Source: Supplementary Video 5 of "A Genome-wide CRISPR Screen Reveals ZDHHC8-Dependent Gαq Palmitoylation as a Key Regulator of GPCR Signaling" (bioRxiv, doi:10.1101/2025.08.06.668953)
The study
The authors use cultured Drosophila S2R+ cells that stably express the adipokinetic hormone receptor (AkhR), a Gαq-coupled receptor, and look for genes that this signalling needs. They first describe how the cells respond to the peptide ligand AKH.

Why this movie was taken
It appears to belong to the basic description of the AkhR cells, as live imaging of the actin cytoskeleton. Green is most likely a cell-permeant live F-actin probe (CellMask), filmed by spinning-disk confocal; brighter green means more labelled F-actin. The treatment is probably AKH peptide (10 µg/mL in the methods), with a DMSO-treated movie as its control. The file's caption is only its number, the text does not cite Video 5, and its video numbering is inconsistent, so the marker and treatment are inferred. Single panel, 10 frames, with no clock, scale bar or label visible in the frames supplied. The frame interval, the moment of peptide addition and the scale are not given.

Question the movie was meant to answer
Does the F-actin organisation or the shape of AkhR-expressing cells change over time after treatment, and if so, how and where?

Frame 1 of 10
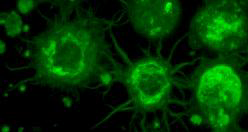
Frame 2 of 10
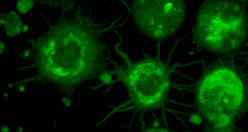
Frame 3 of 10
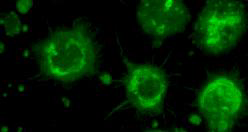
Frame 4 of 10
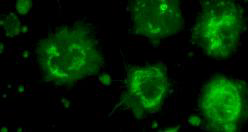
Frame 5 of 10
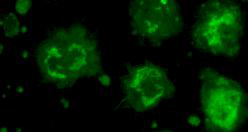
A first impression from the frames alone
Inner rings are present while the periphery collapses, then break as sheets take over, resembling a calcium-driven actin reset. Frames: both spread cells have a bright ring around a dim centre in frames 1-2. The left ring gapes in frame 3 and is two arcs by frame 4; the central ring breaks by frame 6 and becomes patches. Knowledge: in mammalian cells, a calcium rise can trigger transient perinuclear actin assembly, through the formin INF2, while cortical actin falls and then recovers. Inference: a Gαq-calcium response in fly cells could do something similar, with frame 1 already inside the response. Competition for actin monomer between ring and edge is another reading. The staggered breakup of the two rings argues against a single field-wide optical change.

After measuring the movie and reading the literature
Inner actin ring breaks as fly cells contract
In the two fly cells that start with a bright inner actin ring, the ring does not grow while the long protrusions vanish and the cells shrink, and then it opens and folds into patches, which looks more like contraction than a calcium-driven burst of new actin, although contraction itself was not tested.

Tests this claim needs and does not have: z-stacks, a myosin or Rho-kinase block, a nuclear marker, and frames from before AKH. Everything below rests on two ringed cells in one field.

Fly cells carrying the AKH receptor begin this movie spread out, two of them with a bright actin ring around a dim centre. The first reader saw the rings break and suggested a calcium-driven actin reset. The breakage is real; the reset is not supported.

Both rings open (2 of 2). The left is one piece at frame 3 and two at frame 4. The central ring's largest gap grows from 25 to 195 degrees, at all three cuts tried. The left gap grows at two of three cuts, so the claimed stagger between cells is soft. One ring-like DMSO cell shows no progressive opening, though it may be a cell rim.

Timing separates the ideas best. In a mammalian reset, perinuclear actin rises as the edge falls, then reverses within about two minutes. Here, after bleach correction, ring signal falls together with the periphery, to 0.63 and 0.71 by frame 3. It then stays nearly flat to frame 8 while the rings break. An assembly phase before frame 1 cannot be excluded, but the authors label that frame t=0.

Several measurements limit my own reading. Summed ring signal ends at about half, and a fixed brightness cut shows loss continuing to frame 8. Peak brightness does not rise, as concentration by contraction might predict. The DMSO ring also loses half its signal, so the loss is not specific to AKH. One cell of five barely shrinks, and one non-ringed cell's bright signal dips and recovers.

Contraction is still the best reading. Four of five cells lose more than a third of their area, ring radius falls in step with cell radius, and fragments move over the dim centre. S2R+ cells have perinuclear myosin II, and Fog contracts their perinuclear actomyosin network. The source's screen labels Rho kinase among AKH-resistance hits, which fits but concerns survival over days. Lifting of cells out of the optical slice is the strongest rival, since detachment is reported and focused debris tests only the substrate plane.

The source shows this field in Fig 1G and says actin 'collapses inward' without mentioning rings. What remains new beyond the Fog work is a live sequence of ring opening after a Gαq-coupled receptor, a detail of a reported collapse.

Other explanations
1) Cells lift or round up so that a fixed slice cuts the ring at another height: about 0.25, may act together with contraction. For: detachment is reported, summed ring signal drops, pieces appear over the centre. Against: debris stays focused, but that tests only the substrate plane.
2) Calcium-driven actin reset (first reader): about 0.08. For: AKH raises calcium (Fig 1C); edges collapse and later become lobed; left edge signal relative to debris rises to about 1.3; ring signal does fall, so a decay phase alone is compatible. Against: in mammals the perinuclear actin rises as the cortex falls and reverses within about two minutes; here ring signal falls together with the periphery in frames 1-3 in 2 of 2 cells. Central edge rise is not durable (1.16, then 1.02). An assembly phase before frame 1 cannot be excluded; the authors label this frame t=0.
3) Ring disassembly, without calcium reset, or monomer competition with the edge sheets: about 0.10. For: halved ring signal and the fixed-cut loss. Against: above-median ring signal is nearly flat while sheets appear.
4) Display, bleaching or probe artefact creating a false break: about 0.02. Against: geometry changes; the DMSO ring bleaches without progressive opening. Actin identity rests on the probe alone.

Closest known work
Nearest: PMC10568788 (passages opened). Same: S2R+ cells, GPCR ligand (Fog), contraction of a perinuclear actomyosin network; perinuclear myosin II in control cells. Differs: Concertina (G-alpha-12/13 class) not Gαq; ruffles and star-bursts rather than live opening of a ring. Left as new: only the live sequence, ring present at first frame then opening and folding, after a Gαq-coupled receptor, in 2 cells.
PMC5140269 (passages opened): mammalian calcium-mediated actin reset; ring forms de novo, reverses, needs INF2, not blocked by blebbistatin. Differs in all that was measured here except edge loss.
PMC6872576 (passages opened): Gαq, calcium and INF2 give transient nuclear actin in mammalian cells; inside the nucleus.
PMC12868199 (abstract only): calcium/INF2 perinuclear rim. PMC6128210 could not be opened.

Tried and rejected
My earlier wording that ring material is kept and only rearranged is withdrawn: peak brightness is nearly kept, but summed ring signal halves. Ring build-up in frames 1-3 was looked for by peak, area and summed signal and not found in 2 of 2 cells. The other three cells were measured: none has a ring; the lower-right cell's bright signal dips to 0.46 at frame 4 and returns to 1.05, but its bright mass is a dome near the frame edge and the mask is relative, so it is not read as an actin reset; it is a count that a calcium-reset supporter could cite (1 of 5). The top cell barely shrinks (0.89). Stagger between cells was rejected as not robust to the cut. The DMSO cell is a weak control: one cell, partly covered by a neighbour, possibly a cell rim. Searches found no open paper on a fly INF2-like calcium actin response; a limited search.

